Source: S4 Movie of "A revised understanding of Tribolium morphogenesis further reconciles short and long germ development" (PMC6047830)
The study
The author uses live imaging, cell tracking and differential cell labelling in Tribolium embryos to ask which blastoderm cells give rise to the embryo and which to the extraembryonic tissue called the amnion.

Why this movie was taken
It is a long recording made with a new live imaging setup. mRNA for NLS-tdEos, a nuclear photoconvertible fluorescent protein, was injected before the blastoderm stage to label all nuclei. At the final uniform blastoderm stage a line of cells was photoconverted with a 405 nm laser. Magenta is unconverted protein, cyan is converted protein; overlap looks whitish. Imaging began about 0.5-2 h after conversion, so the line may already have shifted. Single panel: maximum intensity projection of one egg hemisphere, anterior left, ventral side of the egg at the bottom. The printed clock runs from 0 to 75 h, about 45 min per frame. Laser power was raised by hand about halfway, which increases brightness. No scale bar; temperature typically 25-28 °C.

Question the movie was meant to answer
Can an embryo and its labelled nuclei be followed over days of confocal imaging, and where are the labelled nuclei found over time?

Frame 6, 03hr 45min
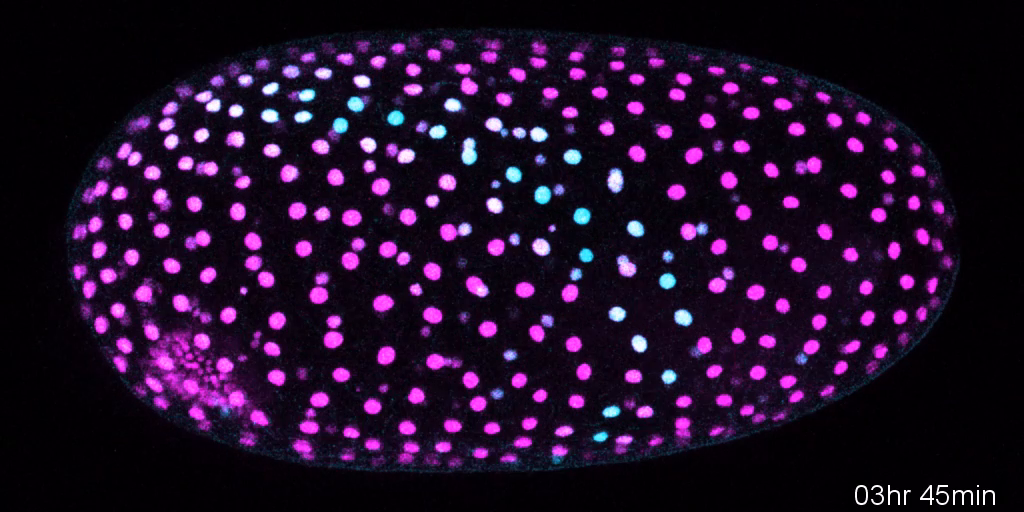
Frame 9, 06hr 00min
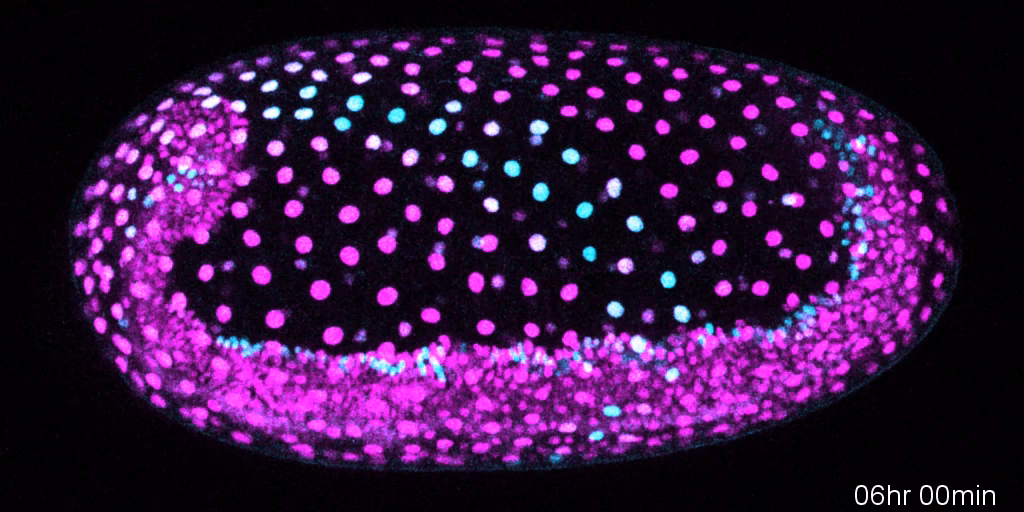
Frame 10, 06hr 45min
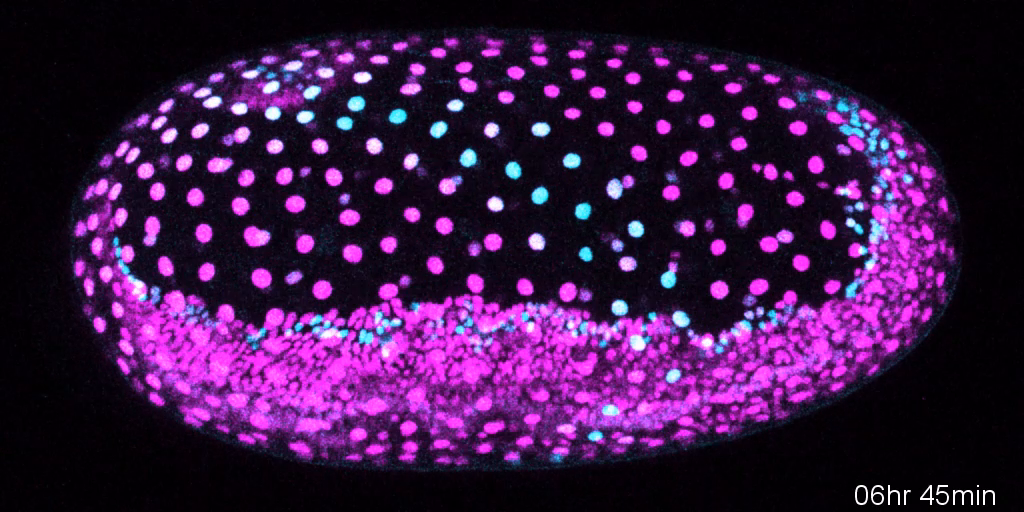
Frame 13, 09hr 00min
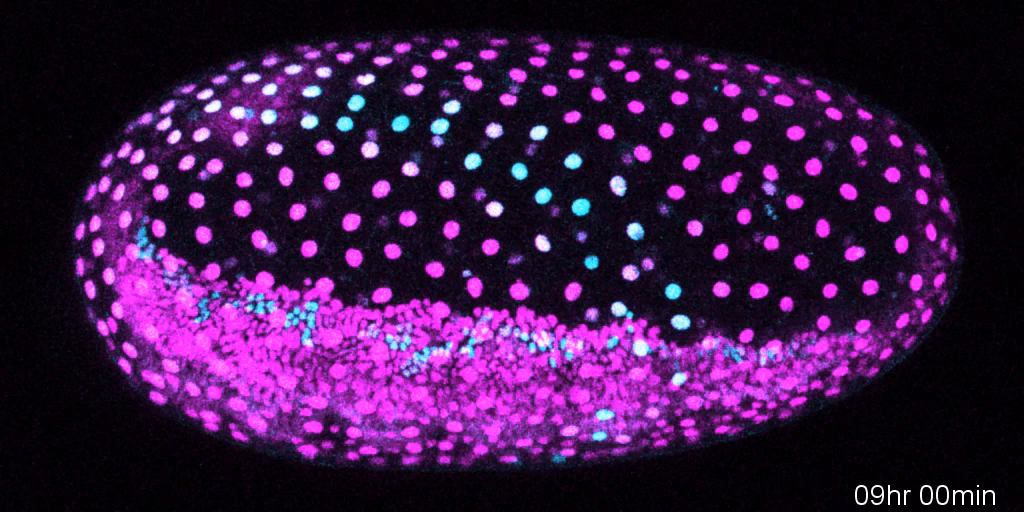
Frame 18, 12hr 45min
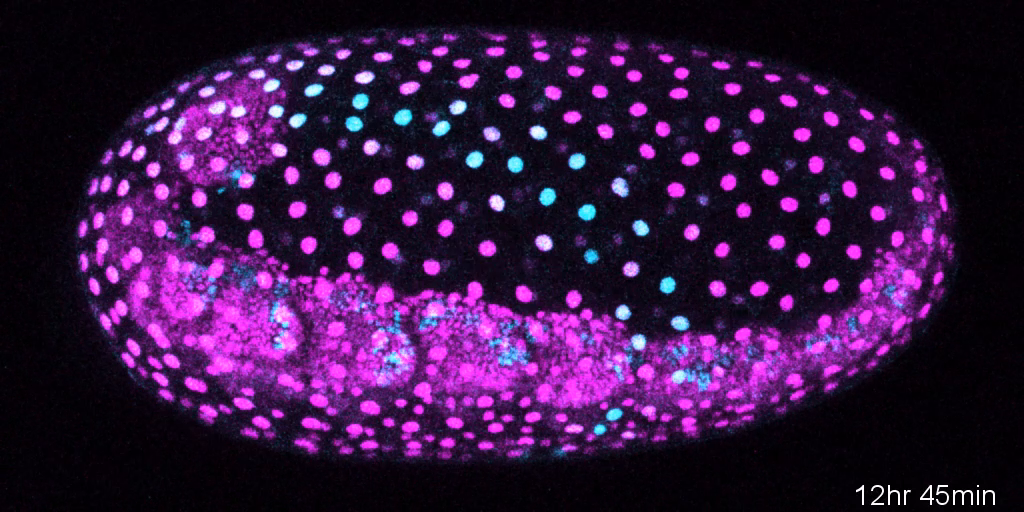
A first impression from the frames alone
Converted cells at the germband's outermost edge end up inside it, with unconverted cells dorsal to them: possible tissue flow around the edge. In the frames, converted nuclei form an almost continuous outermost row at the trunk edge at 06hr 00min. By 06hr 45min to 09hr 00min a fringe of unconverted nuclei lies dorsal to them, and by 12hr 45min many sit well inside the lateral tissue. The serosal nuclei above barely move. Inference: epithelium may roll around the fold from the yolk-facing or amnion-side layer into the outer ectoderm, so tissue that looks like amnion by position could be future dorsal or lateral embryo. Embryo roll, amnion unfolding, or overlying serosal nuclei could mimic part of this.

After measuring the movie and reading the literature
Beetle edge cells flow around into the embryo
In one beetle embryo, labelled cells that first mark the outer edge of the body strip soon lie inside it with unlabelled cells outside them, which fits the tissue flow around the edge that this paper already reports as its main result.

In this Tribolium embryo a line of blastoderm nuclei was converted to cyan. At 6 h small cyan nuclei mark the dorsal edge of the trunk germband; later, unconverted nuclei lie outside them. The pixels confirm this for one embryo. In 20-px bins, counting small nuclei only, converted nuclei were outermost in 6 of 9 occupied bins at frame 9. They had been overtaken in 9 of 12 bins at frame 10, 11 of 12 at frame 13 and 12 of 14 at frame 16. The count is not smooth: frames 14 and 15 gave 8 of 19 and 8 of 15. Median depth below the edge rose from 13 to 32 px by frame 13. Serosal nuclei moved under 2 px per frame. A third to nearly half of fringe detections are large, but the effect holds without them.

There are two phases. Between frames 8 and 10 the edge swings about 70 px dorsally, and much of the overtaking appears by the end of that swing. The paper reports pulsation and rotation of the germband, so uncurling of a deep edge may explain part of this step. Afterwards the edge is nearly still while converted signal moves 16 px further ventrally and forms stripes in limb-bud-like bulges.

The test that would settle it, a cross-section or cell track of this row, cannot be run on a projection at 45 min per frame. Layer crossing in S4 is therefore inferred from two other embryos. In S2 the author's marked nuclei, unmarked as they join the embryo, fall from 97 to 0 while 58-59 stay outside. S3, the same embryo, shows a line bunching at the edge and then stringing out into a limb bud. In S5's section a converted patch moves from the serosa-facing side round the edge to greater depth, 22 to 41 px. Flow around the fold is thus the best explanation. Of the reader's two possible source layers, the amnion side fits; the yolk-facing side does not. The driving mechanism is untested here.

This is the central result of the source paper, stated in its abstract and Results, tracked in Fig 2, sectioned in Fig 3 and drawn in Fig 6 and S6 Fig. The clone series in S1-S3 Figs agree with it. S4 is cited only for long-term imaging. What remains is an undescribed further example in one embryo, so interest is low.

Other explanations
1. Germband rotation or pulsation within the serosa, or uncurling of a deep edge. For: the edge moves about 70 px dorsally in frames 8-10, 9 of 12 bins are already overtaken by frame 10, frame 8 is dim, and the paper describes pulsation and rotation. Against: signal moves a further 16 px ventrally after the edge stops, and turning an intact sheet does not put new cells beyond its edge in a full projection unless they come from the fold. Substantial share of the first step about 0.4; whole explanation about 0.06.
2. Fringe is overlying serosa. For: 33-45% of fringe detections are large. Against: counting only small nuclei keeps the effect, and serosal nuclei barely move. About 0.03.
3. Loss of converted signal at the edge. Against: converted area rises from 1,249 px (frame 9) to 2,192-3,126 px (frames 10-18), and signal appears at depth. About 0.02.
4. Intercalation or division within the ventral layer only. For: intercalation is shown in the source (Fig 4, a check, posterior zone) and may shape the stripes. Against: does not supply the unconverted fringe. About 0.05 alone.

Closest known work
Nearest: PMC6047830 (opened, the source). Same flow, stage, trunk region (Fig 2) and label type (Fig 3); differs only in using other embryos, with tracking and sections. Left as new: only that the undescribed S4 line shows it along much of one trunk.
PMC13569860 (keyword passages opened): light-sheet gastrulation datasets; reports a germband rotated about 48 degrees within the serosa and cites the source; bears on the rotation rival; returned passages do not describe edge flow.
PMC6794076, PMC7645651, PMC4786423, PMC3828757: abstract openings only, not opened; related folding, serosa spreading and later membrane events, not compared in detail.

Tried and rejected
Stage drift (serosal matching); serosa as the fringe (sizes; small nuclei only); label loss (area). Frames 17-18 rebound of edge signal traced to x = 620-700, with converted serosal nuclei. Against or inconclusive: overtaken bins drop to 8 of 19 and 8 of 15 in frames 14-15; germband extent from a minimum-filtered profile jumps between 289 and 308 px, too noisy to separate tilt from flow; S7 is no usable control. Not possible: cross-section or single-nucleus tracking of the S4 row.

